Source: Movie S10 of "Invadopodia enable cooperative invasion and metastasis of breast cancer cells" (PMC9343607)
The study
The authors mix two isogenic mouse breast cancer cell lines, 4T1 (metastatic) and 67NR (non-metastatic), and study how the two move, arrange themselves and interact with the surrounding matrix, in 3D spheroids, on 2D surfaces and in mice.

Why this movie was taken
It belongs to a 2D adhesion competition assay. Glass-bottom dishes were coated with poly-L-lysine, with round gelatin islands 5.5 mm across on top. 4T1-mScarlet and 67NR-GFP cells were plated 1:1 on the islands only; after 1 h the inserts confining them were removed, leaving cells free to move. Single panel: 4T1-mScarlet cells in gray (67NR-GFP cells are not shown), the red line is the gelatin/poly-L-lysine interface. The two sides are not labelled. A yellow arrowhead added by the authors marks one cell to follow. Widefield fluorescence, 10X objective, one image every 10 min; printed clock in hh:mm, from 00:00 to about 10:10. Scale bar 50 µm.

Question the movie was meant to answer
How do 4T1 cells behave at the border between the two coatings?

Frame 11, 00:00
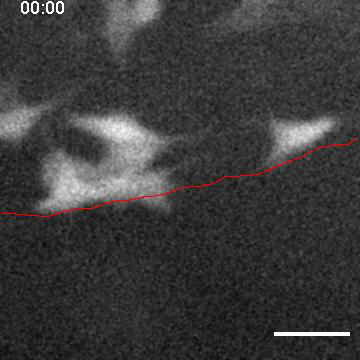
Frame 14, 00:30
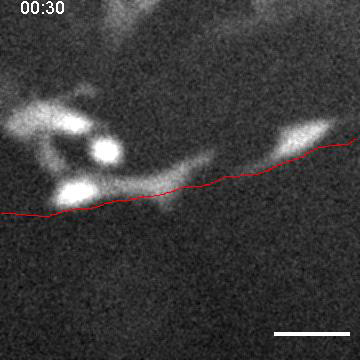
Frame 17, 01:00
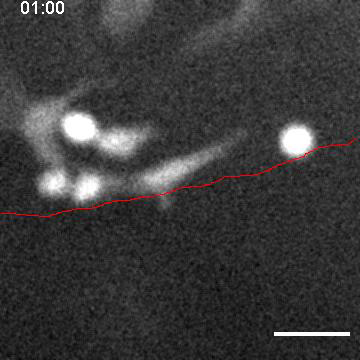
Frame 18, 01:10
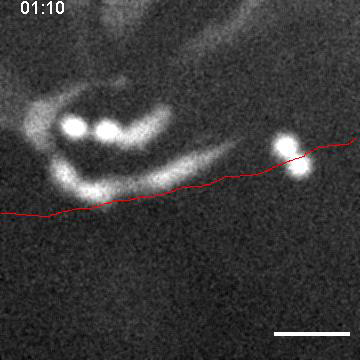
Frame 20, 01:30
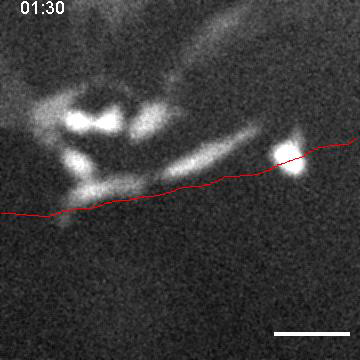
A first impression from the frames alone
Two 4T1 cells at different times put their feet across the same spot on the border, and the marked cell's along-border travel stalls there. Seen: from 00:00 to about 01:00 a small foot of the first border group crosses the line at one place, then withdraws. About four hours later the marked cell moves along the border, grows its foot at nearly the same place (within roughly 10 µm by eye), and stops travelling. It pulses, crosses and returns around this place from about 05:00. Its last visible foot, near 09:50, is close to where the first foot was. The notes treat these as unrelated probes. Inference: this part of the edge may be unusually permissive (a gelatin fleck or coating gap). Alternatively, the first foot may have left adhesive footprint such as fibronectin, membrane or retraction fibres that a later cell reused. A footprint would mean that early failed probes prepare the far surface for later crossing. Coincidence is quite possible, because other feet cross elsewhere and the border in view is short.

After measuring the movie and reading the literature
Two cell feet cross one border spot
In one movie, one pair of cancer-cell protrusions, four hours apart, crossed the edge of a gelatin coating at the same place to within a few micrometres, but this is what chance could give and nothing shows that the first prepared the way for the second.

The cause of this match cannot be tested here: the labelled gelatin is not shown, nothing was stained, and this is the only movie of the assay. What can be said rests on one pair of feet in one field.

The 4T1 cells crawl along the inside of the gelatin edge and occasionally push a foot onto poly-L-lysine. Two such feet, hours apart and apparently from different cells, use the same spot, and the marked cell stops there.

The observation holds. Along the red line (245 µm in view), the first foot sits at 103-110 µm from 00:00 to 01:00, reaches only 3-8 µm past the line, and is gone at 01:10. The site stays empty until about 05:00. The marked cell's foot is clear at 05:10 at 109 µm, wanders over 103-118 µm, reaches 23 µm out at 07:50, and is last seen at 104 µm. A second measure puts its start at 112-113 µm, so the match is 1-4 µm. The cell body advances at 14-20 µm/h before the foot, continues while it grows, then stops near 115 µm from 06:00 to 08:40. Drift is at most 0.3 µm on a weak landmark, and the line is well placed at this site.

Chance is not excluded. A random second foot would land within 5 µm of the first's range 8% of the time over the whole border, and 18-30% over the stretch the cell could reach. Shifting later crossings against earlier ones gives P of 0.14, 0.05 and 0.14 at three thresholds, with 4-6 events. The overlap is above average each time, which speaks mildly for favoured places, but the match was picked afterwards.

A footprint might leave something visible. Averaging 22 frames between visits shows no mScarlet remnant; unlabelled matrix would escape. A coating defect might show as a bend or fleck: the line is straight to within 1 µm at the site and the background is a smooth gradient, but the gelatin itself is unseen.

The stall has ordinary candidates: a foot planted on the other coating, and a neighbour that overlaps the cell from about 05:40. Blocking alone fails, because gelatin directly ahead is nearly empty at 06:30-07:00.

The paper reports crossing and return, not its place. Footprint memory is established in other cells (PMC8257581). I judge coincidence most likely (about 65%), a permissive edge next (20%), a footprint least (7-8%). Mapping crossings across the tiled fields against the labelled gelatin would decide.

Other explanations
1. Locally permissive edge (thin gelatin, fleck or gap), about 20%. For: two stretches are each crossed twice, and overlap exceeds the shifted average; island edges in Fig. 4f are scalloped. Against: the traced line deviates under 1 µm from its smooth course at 99-115 µm (-1.6 µm at 121 µm), and no fleck shows in the mScarlet background, only smooth haze. The labelled-gelatin channel is not in the movie: untested.
2. Adhesive footprint left by the first foot, about 8%. For: shown in other cells (PMC8257581); the source paper cites fibronectin, laminin and collagen I in 4T1 spheroids; positions agree. Against: no fluorescent remnant; the cell's body stops beyond the first foot and the cell finally withdraws. Unlabelled matrix or thin fibres would be invisible at 10X/0.3 NA: untested.
3. Neighbour steering or blocking, contributing to the stall, about 30% (not exclusive). For: a bright neighbour lies just above and ahead by about 05:00-05:40 and overlaps during the stall. By eye in frames 22-31 it may be the owner of the first foot, rounded at about 02:00 and respread; inference only at 10-min intervals. Against: gelatin 2-9 µm above the line directly ahead is nearly empty at 06:30-07:00 (52-58 counts) and the cell does not advance; after the neighbour moves right (about 08:30) the marked cell goes left.
4. Unseen 67NR-GFP cells at the site, about 5%: not shown, untestable.
5. Stage drift or misdrawn line, about 2%: disfavoured by checks.

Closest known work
Nearest opened: PMC8257581 (passages). MDCK cells on micropatterned tracks leave long-lived footprints including fibronectin and laminin; cells favour visited ground, pre-conditioned surfaces make later cells spread and move more; RPE1 show a milder effect. Same: an earlier visit can direct a later cell. Different: tested with conditioned surfaces and staining; no border between coatings; other cells. What is left as new here is only one matched pair of feet at a gelatin/poly-L-lysine border, cause untested.
PMC9343607 (source, opened): crossing and return reported, place not.
Abstracts/openings only: PMC7511357 (T-plastin) and PMC10427406 (macrophages on alternating surfaces), protrusions across non-adhesive gaps, no site reuse described; PMC10397319, PMC9786993, PMC11081009, retraction fibres and migrasomes left behind cells, not border crossing.

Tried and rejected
Drift (at most 0.3 µm); misdrawn line at the site (cell edges read 0 there between visits); local bend of the line (under 1 µm at the site); visible fleck or residue (none; the background step near the site is part of a smooth gradient). The first area measurement near 200 µm was contaminated by the scale bar and redone. Simple blocking ahead as the whole cause of the stall (strip ahead nearly empty). My earlier figure of 27 µm/h before the stall partly counted the growing foot; remeasured on the gelatin side only. A faint event at 72-86 µm at 03:40-03:50 lies where the arrowhead was filled in and is not counted. Searches found no report of reuse of a crossing site at a coating border.

